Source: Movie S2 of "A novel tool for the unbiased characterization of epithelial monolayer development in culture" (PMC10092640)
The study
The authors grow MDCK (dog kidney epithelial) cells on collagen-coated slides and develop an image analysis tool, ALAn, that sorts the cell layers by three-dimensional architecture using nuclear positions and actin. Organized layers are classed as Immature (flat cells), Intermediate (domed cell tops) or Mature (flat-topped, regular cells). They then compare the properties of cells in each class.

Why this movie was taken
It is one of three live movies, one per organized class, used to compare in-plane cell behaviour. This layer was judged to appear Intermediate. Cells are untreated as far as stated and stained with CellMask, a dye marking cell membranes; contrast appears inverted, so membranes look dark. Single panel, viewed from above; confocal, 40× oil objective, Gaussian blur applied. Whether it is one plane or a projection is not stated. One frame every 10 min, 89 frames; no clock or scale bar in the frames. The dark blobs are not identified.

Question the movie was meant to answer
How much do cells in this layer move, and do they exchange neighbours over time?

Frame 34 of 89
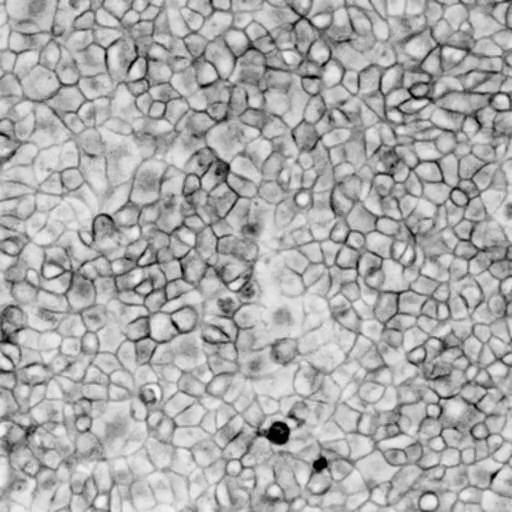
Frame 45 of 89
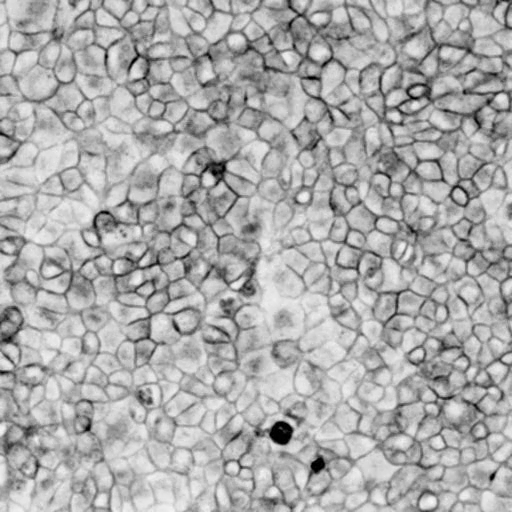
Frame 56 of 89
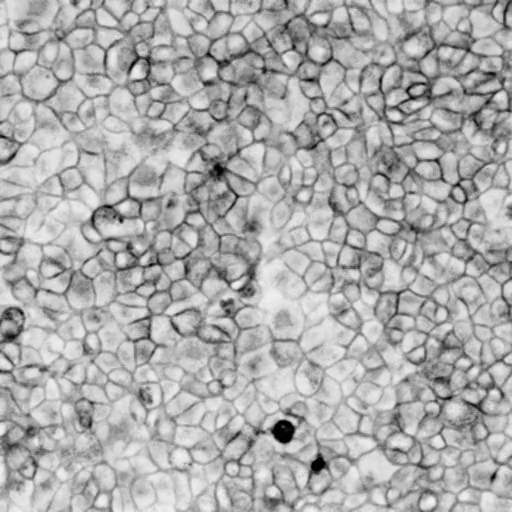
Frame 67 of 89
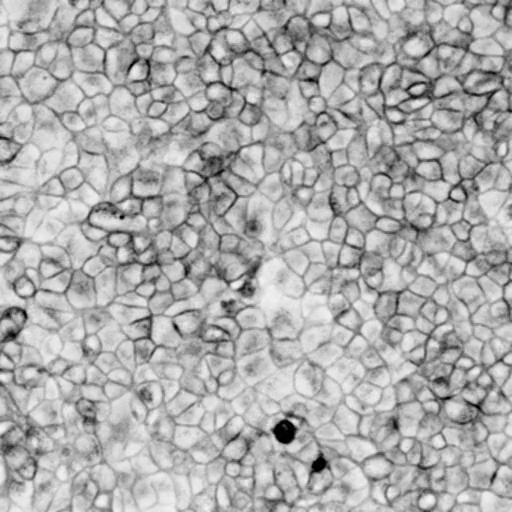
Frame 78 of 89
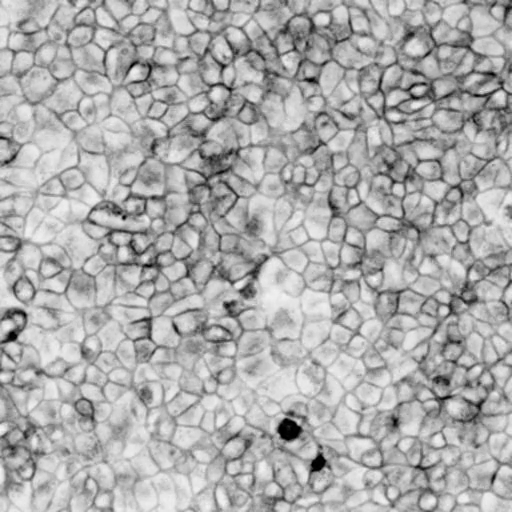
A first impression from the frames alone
A cell-inside-a-cell figure forms next to a fresh division. Seen: just after the neighbour divides, a small cell gains a sharp ring around a pale rim with a dense inner body. That body turns granular and shrinks slowly over hours while the surroundings stay closed. Established: in other cultured epithelia, loss of adhesion around mitosis can lead to one cell enclosing another, and epithelial cells can also engulf dying neighbours. Inference: a cell may have been internalised and slowly digested, so cell loss here need not mean shedding from the apical surface. That would help explain why divisions are clear while no completed extrusion could be confirmed.

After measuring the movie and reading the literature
Ring-in-ring cell was there before neighbour divided
A small cell that seems to hold another body inside it was already faintly visible from the first frames, so the neighbour's later division did not create it, and the flat movie cannot show whether anything was really swallowed.

First the limit: the claim that a cell was swallowed and digested needs a depth view, a second nucleus or colour, a death marker and a lysosome marker. None exists for this movie. Everything below rests on one figure beside one division.

The figure is real. At about x=150, y=395 a ring surrounds a pale crescent and a dense inner body that becomes granular. The neighbour rounds from about frame 20 and is two cells at frame 31.

The stated order is wrong. Averaging frames shows two nested contours, faint but visible, at frames 1-3, about 4.7 hours before the split. Darkness in a fixed window rises from 9.6 at frame 1 to 42.3 at frame 29, then peaks near 50, although that window includes some of the neighbour's border. The pale crescent is clear by frame 28. Around the division, the main change is that the outer contour sharpens. The rise quickens as the neighbour rounds, so an influence is possible, but this is one coincidence with a confounded measure.

"Slow shrinkage" is only partly right. The inner contour withdraws about 7 px between frames 21 and 41, then holds. The dark area is then unchanged (108 and 105 px), while its darkest part falls from 75 to 31 px. The centre does not darken steadily. Breakdown, dispersal of dye and change of focus all fit.

Mitotic entosis from this division is very unlikely. In the defining study the cell that enters is the one that divides. Here the inner body came first and both daughters remain outside.

Three readings remain close. A dying body pocketed by a neighbour (about 35%) explains the closed inner contour and one-sided withdrawal. One cell with internalised dye beside its nucleus or a vacuole (about 32%) resembles cells in Movie S1. Overlap in depth (about 25%) explains an outer ring that begins faint, overlaps neighbours, then sharpens and becomes polygonal; the paper shows cells above and settling into layers.

The body is not exceptional in darkness (52nd of 352 spots). None of 5 other candidates in this movie, and none of the places examined in S1 and S3, showed the same sequence.

The source paper does not describe the event in what was read or viewed. The nearest opened work is mitotic entosis in 16HBE cells. The idea that cell loss here need not mean shedding rests on one ambiguous figure and is not supported by this movie. An xz view of the original stack would settle much of it.

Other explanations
A. One ordinary cell with internalised CellMask beside a pale nucleus or vacuole: ~32%. For: S1 shows dark granular clusters beside pale round areas that darken over hours; late frames of the target look alike. Against: closed inner contour with a pale lumen at frames 20-31.
B. Overlap in depth: a round cell or debris above or below the sheet, moving into the imaged plane or settling: ~25%. For: the outer ring starts faint and overlaps neighbouring borders, then sharpens and becomes polygonal; the paper shows round cells above layers and an apically protruding cell settling (Supplemental Figure 8A-C), and domed tops in Intermediate layers (Figure 4E). Against: the inner body's change of texture needs a further cause. A and B could combine.
C. Mitotic entosis from this division: <=2%. In every event analysed by Durgan et al. the inner cell enters during or shortly after its own mitosis. Here the inner body predates the split and both daughters stay outside.
D. Uptake or entosis of a live cell before the movie: ~5%. Not testable.
E. Noise, drift or splice: <1%.

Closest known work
Nearest opened: PMC5505699 (Durgan 2017, passages): cell-in-cell formation in adherent epithelium driven by mitosis, inner cell later dying. Same: nested figure in an adherent sheet next to a mitosis. Differs: Cdc42-depleted 16HBE, and the inner cell is itself the mitotic one; here the body predates the division. Left as new: at most one possible, unproven instance in untreated MDCK, not tied to mitosis.
PMC10907354 (entosis review, opened in passages): stages of inner-cell shrinkage, vacuole enlargement and condensed remnants. Similar in shape; no markers here.
PMC5712531 (abstract only): epithelial cells clear apoptotic cells as non-professional phagocytes; fly ovary.
PMC7448217 (abstract only): airway epithelial cells take up apoptotic cells.
No paper on cell-in-cell figures in unperturbed MDCK sheets surfaced in 10 searches, which match titles and abstracts only.

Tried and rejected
Formation after the division: rejected by back-tracking and frame averaging. Steady shrinkage: not supported by area. Uniqueness by darkness: rejected, 52nd of 352 dark spots. Five other candidates in this movie at (85,412), (110,222), (26,325), (225,305) and (215,165): dark or ringed bodies, one lobed body with a pale halo at (225,305) present from frame 1, none with the same sequence. S3 candidates looked like ordinary small or ringed cells. Drift and splices: not found. Not a clean measure: the darkness window of a check, which includes the neighbour's border.

